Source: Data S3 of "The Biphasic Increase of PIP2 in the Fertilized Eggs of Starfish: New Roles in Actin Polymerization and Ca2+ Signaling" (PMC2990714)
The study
The authors inject fluorescent probes into living starfish oocytes and eggs to follow PIP2, calcium and actin filaments, and use high probe doses to sequester PIP2 and test what it does at fertilization.

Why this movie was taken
It is a supporting observation of the surface of a living oocyte; no sperm or hormone is mentioned in the caption. The species is most likely Astropecten aranciacus, the one used for the injections. The oocyte was injected with PH-GFP, the PIP2-binding PH domain of PLC-δ1 fused to GFP, shown in greyscale. Immature oocytes have a large nucleus, the germinal vesicle, and short microvilli on the surface. It is a single view of part of one oocyte: 10 sequential confocal images, 47 s apart, about 7 min in all; each image seems to be repeated over several movie frames. Probe dose and time since injection are not given for this movie. No scale bar or clock; eggs are about 300 µm across.

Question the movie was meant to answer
What does the surface of a living oocyte look like with this probe, and does it change or stay the same over several minutes?

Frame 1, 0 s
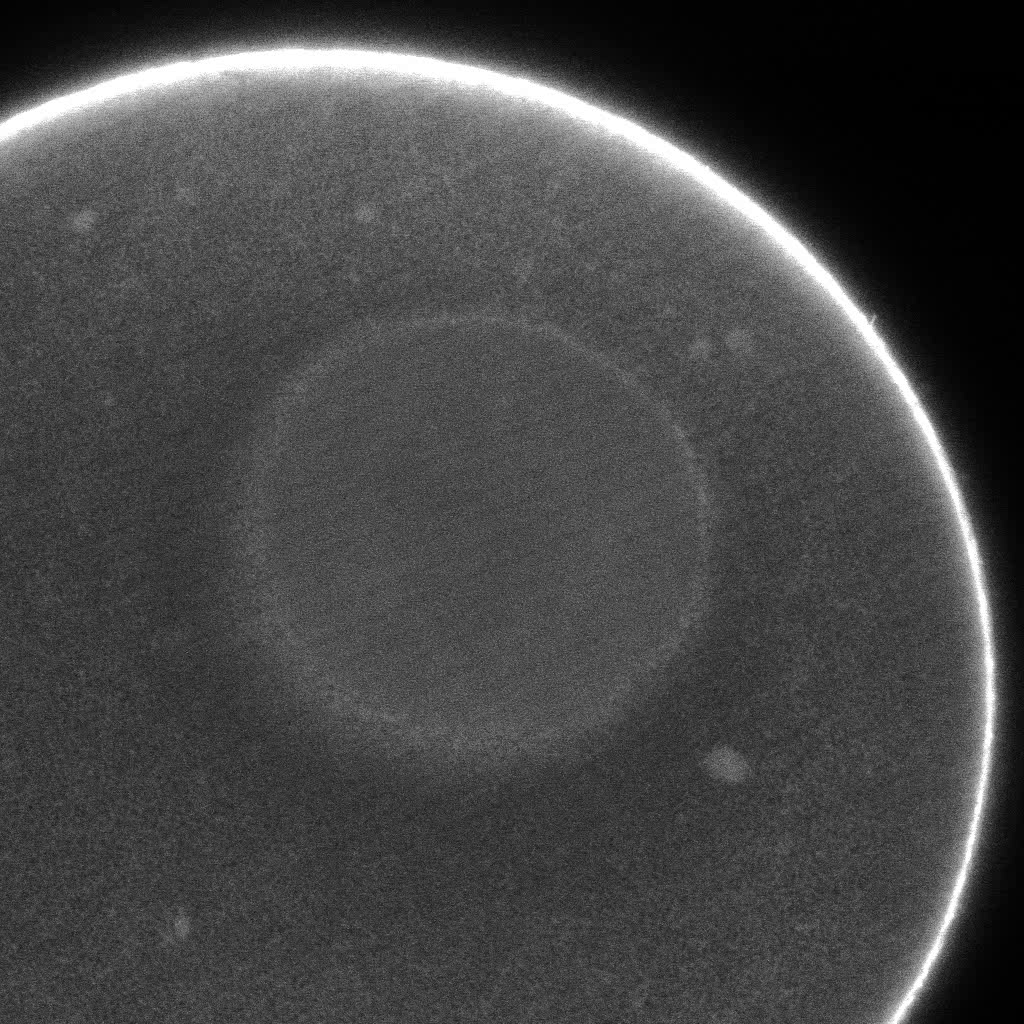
This is an immature starfish oocyte, most likely arrested in meiotic prophase I, since its germinal vesicle is still large, round and sharply bounded. PH-GFP binds the headgroup of PIP2, a lipid made mainly in the inner leaflet of the plasma membrane. There PIP2 is the substrate that phospholipase C cleaves to IP3 and diacylglycerol, and in other cells it also anchors and regulates the actin-binding proteins that shape the cortex and microvilli. The experiment asks whether this PIP2-rich surface is static or keeps remodelling when no sperm or hormone is mentioned.

At the start, the oocyte holds most of its membrane-bound probe at the surface, as a continuous rim far brighter than the cytoplasm, where unbound probe probably makes up much of the haze. The rim is saturated, so small differences in PIP2 along it cannot be read, and its greater width on one side may only reflect an oblique optical section. A single fine spike projects outward from the membrane, probably a microvillus or a longer protrusion carrying PIP2; most short microvilli would merge into the glare. A weak halo outlines the germinal vesicle, and a few dim bodies, of unknown identity, lie in the cytoplasm. Binding to internal membranes is possible, but local probe accumulation could look the same.

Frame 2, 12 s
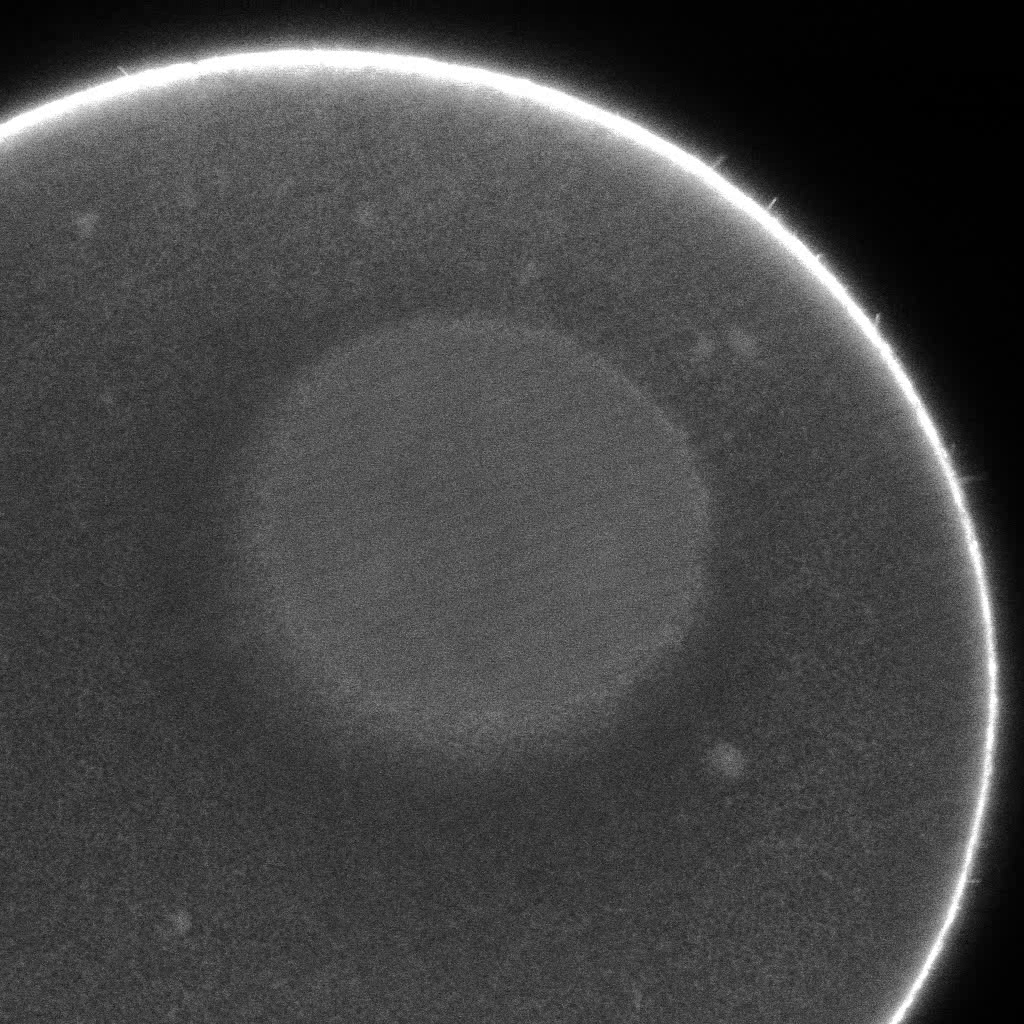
The oocyte's surface looks more active than its still outline suggests. Several fine, PH-GFP-bearing spikes now stand out along the rim where only one was clear before, and one persists close to that earlier site. Actin polymerization probably pushes the PIP2-rich membrane outward into longer microvilli or filopodium-like protrusions, though actin is not labelled here. Spikes this thin could also have swayed or drifted into the optical section, so growth is not proven. The rim stays continuous and bright, with no sign of large-scale PIP2 loss, although saturation would hide modest changes.

The germinal vesicle's interior gains about 14% in brightness while the cytoplasm does not, so it now stands out on every side and its halo stands out less. PH-GFP is probably small enough to seep through nuclear pores, and a rise throughout the nucleoplasm suits such entry better than a slight focus shift. The nuclear boundary remains intact, giving no sign of meiotic resumption, and the cytoplasmic bodies barely move. This is the next confocal image in the series, so the change took one 47 s interval.

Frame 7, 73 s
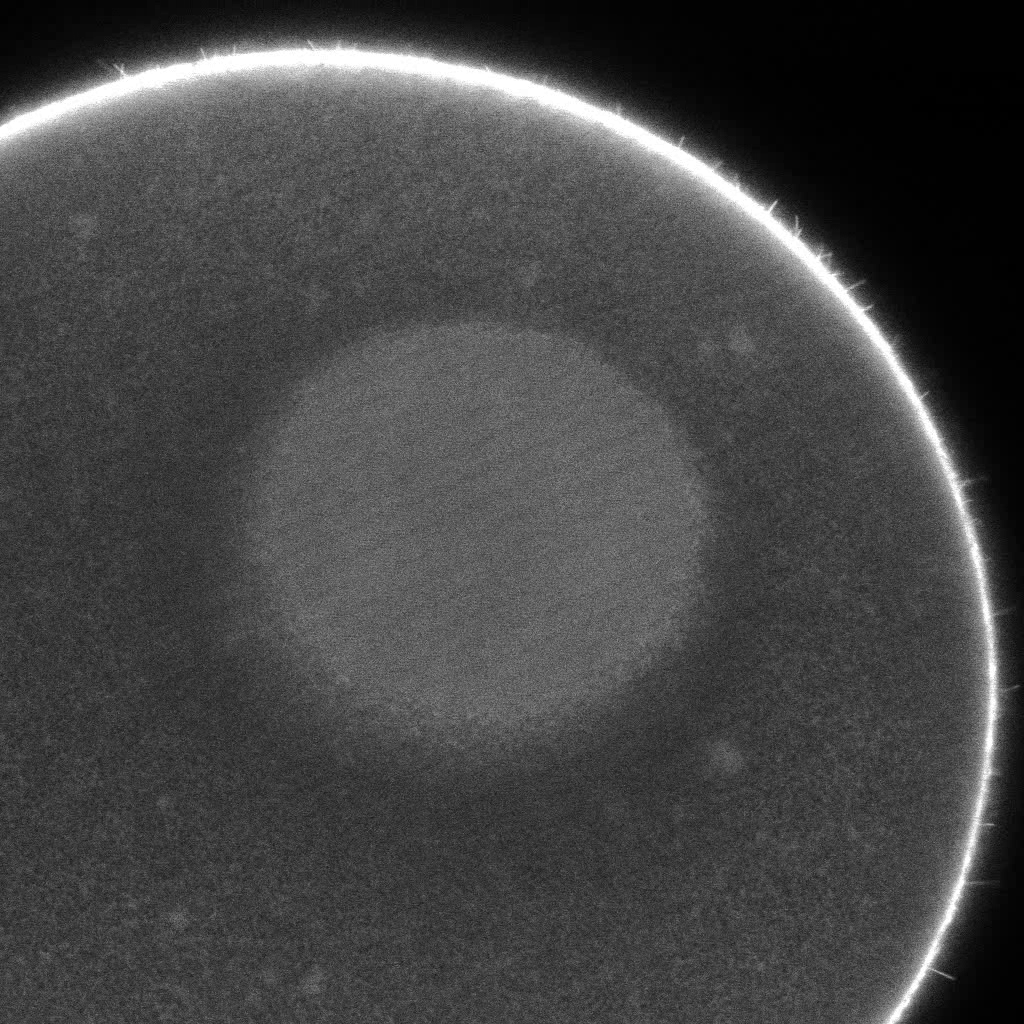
The oocyte is extending more of its PIP2-bearing membrane into fine protrusions, now scattered around most of the visible surface. Some stand at or near earlier sites, and at least one short stub has become a longer spike, which supports real elongation over mere drift into the section, though a small focus change could still reveal extra spikes. Actin assembly inside existing microvilli is the probable driver, and PIP2 in other cells favours it by regulating actin-binding proteins. The probe itself, or illumination, could also contribute. The cell outline holds, so the remodelling is confined to the surface.

The germinal vesicle brightens further against the cytoplasm, and its halo has nearly gone, which fits continued entry of soluble PH-GFP. Nucleoplasm without yolk or organelles also leaves more room for probe, so brightness need not mean nuclear PIP2. Its edge is slightly shifted and less crisp, probably from focus; the nucleus remains distinct, with no clear breakdown.

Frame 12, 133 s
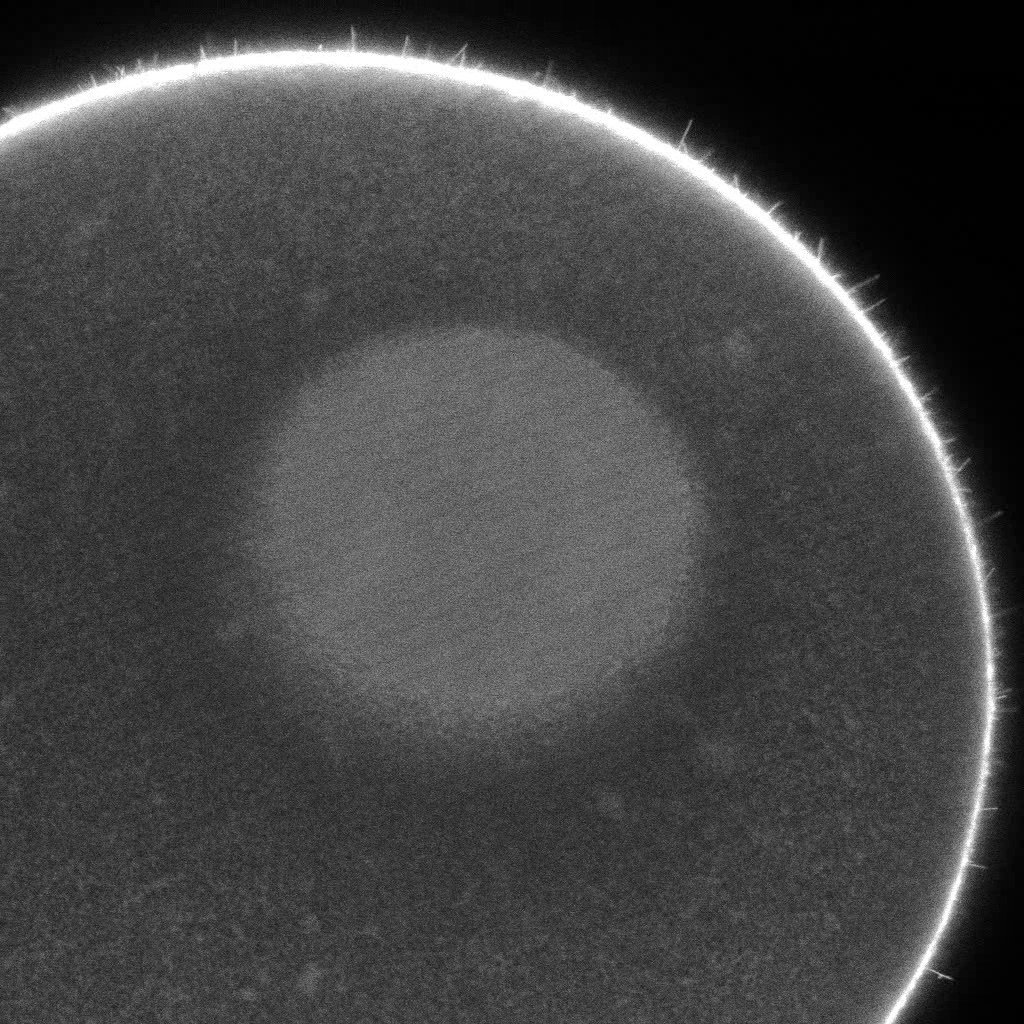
The oocyte keeps building protrusions, and the process now involves nearly all of the visible surface. PIP2-bearing spikes are more numerous and many are longer, including along the top, where only stubs showed before. One stub on the upper flank is now a clear spike. If the oocyte is about 300 µm across, that spike gained roughly 4 µm in one 47 s interval and the longest reach 7 to 8 µm, long for the short microvilli of an immature oocyte. Such extension is well within the reach of actin polymerization, with membrane probably drawn from surface folds or existing microvilli. A few spikes keep nearly the same site but change angle or look bent, so they are flexible and anchored at their base.

Some cytoplasmic bodies fade while others appear, so a small focus change probably contributes to the spike count. The germinal vesicle gains a further 7 to 8% in signal, rather less than in the previous interval, in keeping with slow probe entry, and it remains intact.

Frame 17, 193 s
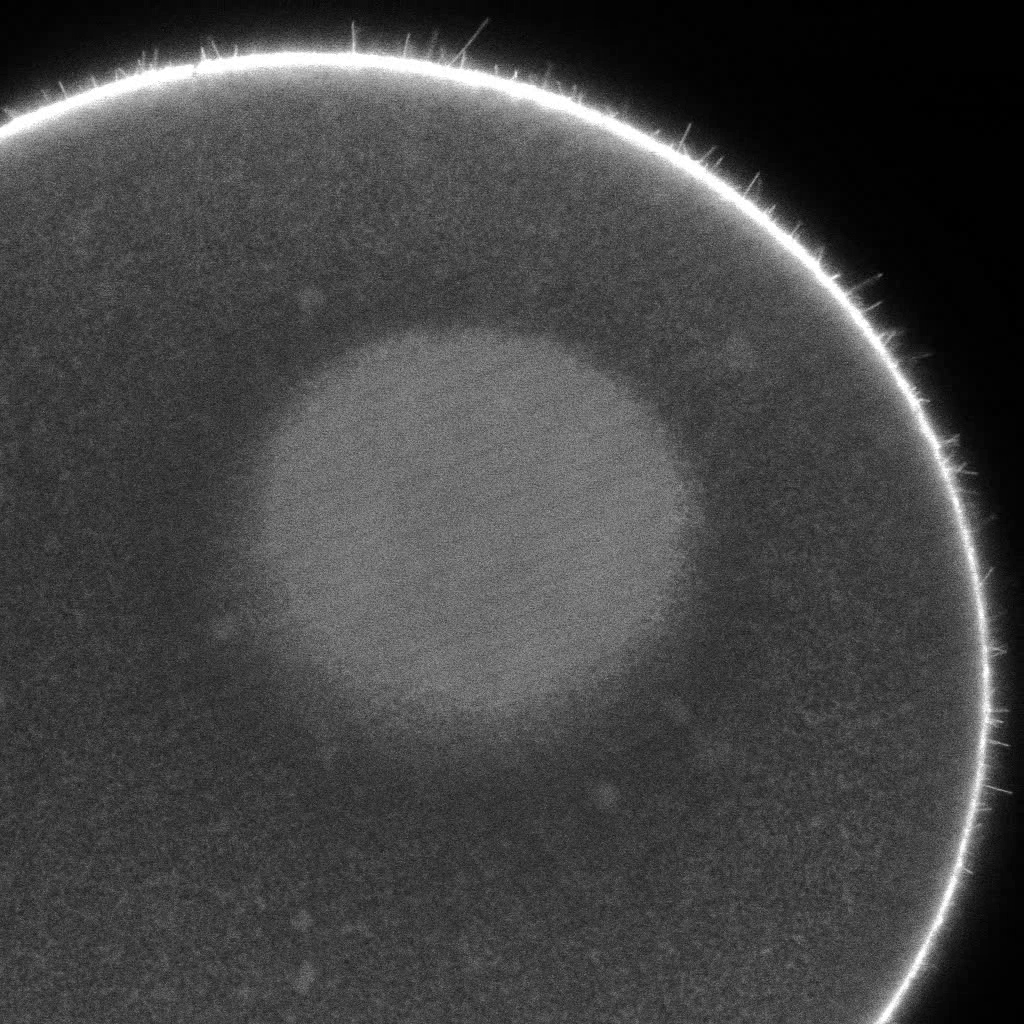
The oocyte is now both lengthening protrusions and losing some, so its surface is turning over while still gaining spikes overall. On the upper surface, one slanted PIP2-bearing spike has become about two and a half times as long from the same base. If the oocyte is about 300 µm across, it gained some 7 to 8 µm in one 47 s interval and reaches 12 to 13 µm, more like a filopodium than a short microvillus. Its steady base and slant favour growth, probably by actin assembly near the tip, though a tilted spike swinging into the section could also look longer. Several neighbouring spikes keep their place and length, so each seems to be controlled locally. New spikes crowd the right flank, while one lower down has vanished, by retraction or by leaving the section.

The right flank and the lower edge of the germinal vesicle both sit slightly further inward, while the top holds. A small tilt or focus change explains this better than contraction, and could add to the spike turnover. The nucleus remains intact and gains a further 8 to 9% in signal, so probe is still entering at much the same pace as before.

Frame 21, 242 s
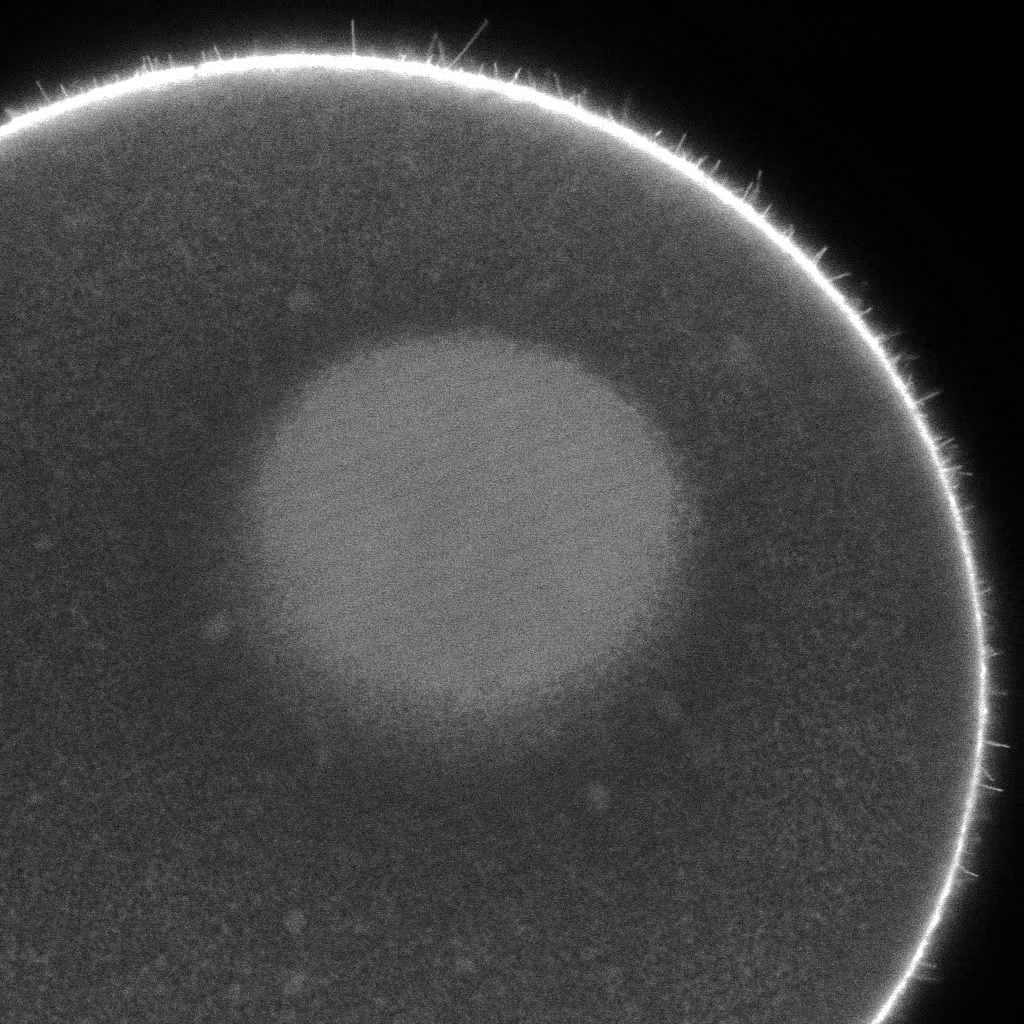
The oocyte keeps turning its protrusions over, with losses and gains now closer to balance than earlier, when gains dominated. On the upper right flank, one long PH-GFP-bearing spike is shorter or gone, while a clear new one stands further round. Lower down, a stub has become a spike and fresh ones appear beyond it, although the mid-flank has lost several. The longest spikes on top persist, so some protrusions last well beyond one imaging interval. Probably each actin core shifts locally between assembly and disassembly, though swaying through the section could mimic part of this.

The cytoplasm and the right flank shift slightly the same way, so the cell body drifts; the nuclear profile also keeps narrowing, which drift within the plane would not cause, so the section is probably creeping away from the nucleus's widest level as well. The long slanted spike's base seems to follow the drift while its tip hardly moves, so the tip may be held in the egg's outer coat; this is a guess. The rim stays bright. The germinal vesicle is intact, with no sign of maturation, and still gains about 5% in signal as probe enters.

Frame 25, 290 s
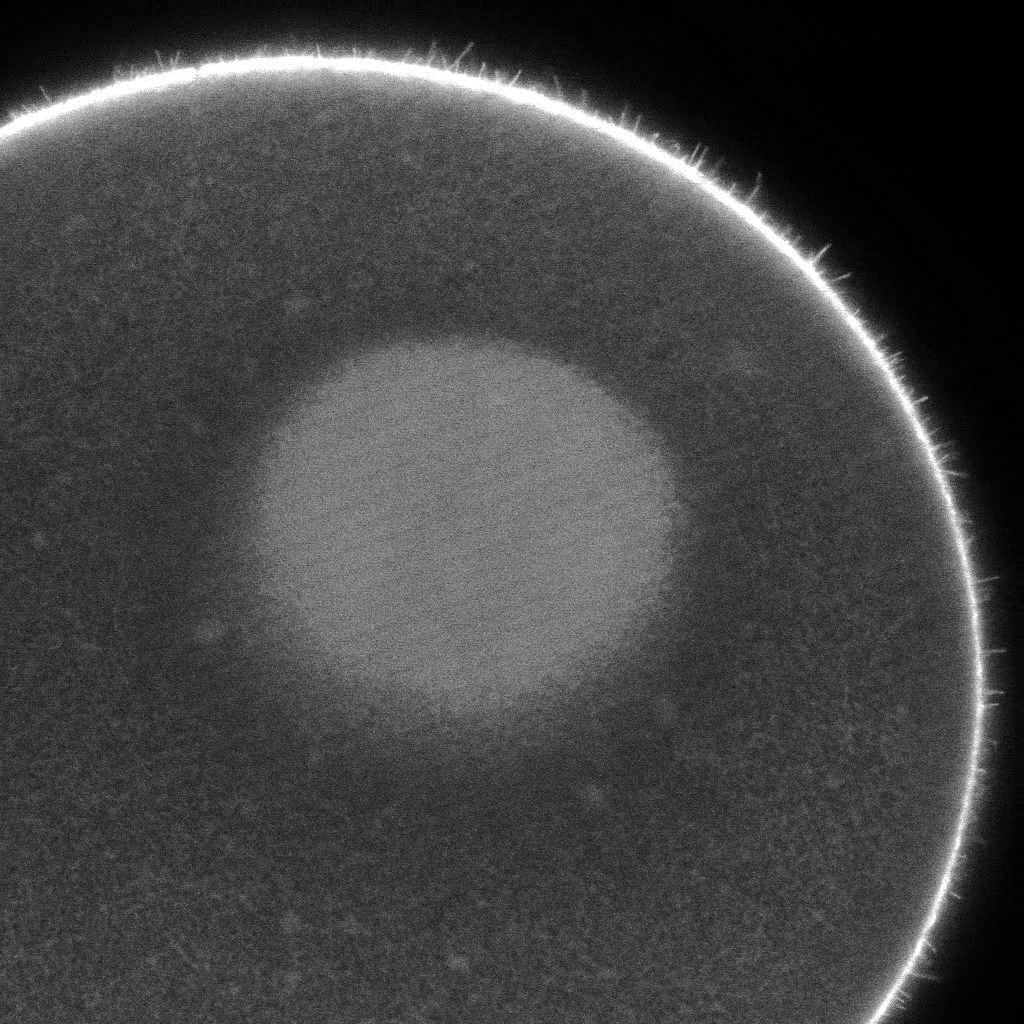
The oocyte now shortens its longest protrusions while keeping up a dense fringe of short ones, so individual spikes are transient although the spiky surface persists. On top, the tall upright PH-GFP-bearing spike is gone and the long slanted one has lost nearly half its length from a steady base. A few micrometres lost in about one imaging interval suits filopodial retraction, probably by actin disassembly or inward flow of the core, though a spike leaning out of the section would look similar. The retreating tip weakens my guess that the outer coat held it.

Elsewhere the oocyte gains spikes, including a clear close-set pair on the upper right flank, while several nearby spikes keep their places. Lower on the right flank, two long spikes have gone and others stand just above. Such neighbouring differences again favour local control over a cell-wide response.

The cell body drifts slightly further. The rim remains bright, and the intact germinal vesicle gains only slightly in signal.

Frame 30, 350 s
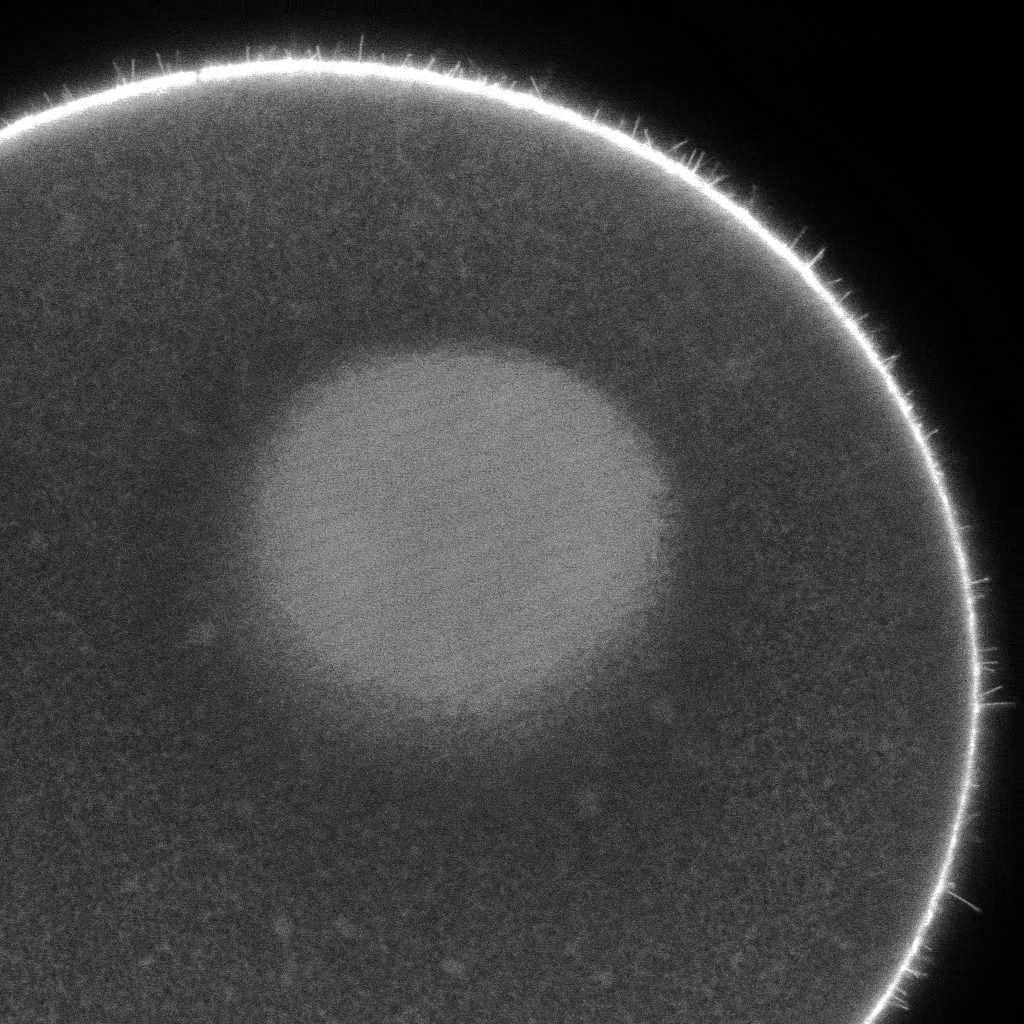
The oocyte resumes extending long protrusions while others shorten, so the retraction at 290 s was one phase of local turnover, not a lasting decline. On the lower right flank, a stub carrying PH-GFP has become a straight spike, and one further up has lengthened from nearly the same base. On top, a tall upright spike stands where only short ones showed. If the oocyte is about 300 µm across, the lower spike gained roughly 6 to 7 µm in one 47 s interval, a plausible rate for actin assembly, though a spike tilting into the section could look similar.

Meanwhile, the long slanted spike on top is no longer recognisable and much of the mid-flank cluster is gone. The close-set pair on the upper right flank persists among more neighbours, which again suggests that each core is controlled locally.

The membrane rim and cytoplasm shift slightly together, supporting drift of the oocyte, while the nuclear profile continues to narrow, so the section is probably still creeping too. The germinal vesicle is intact and gains only about 3%, the smallest rise so far; probe entry is slowing but has not stopped. On the upper left the bright rim is interrupted by a narrow notch where the outline also steps, possibly a fixed membrane fold.

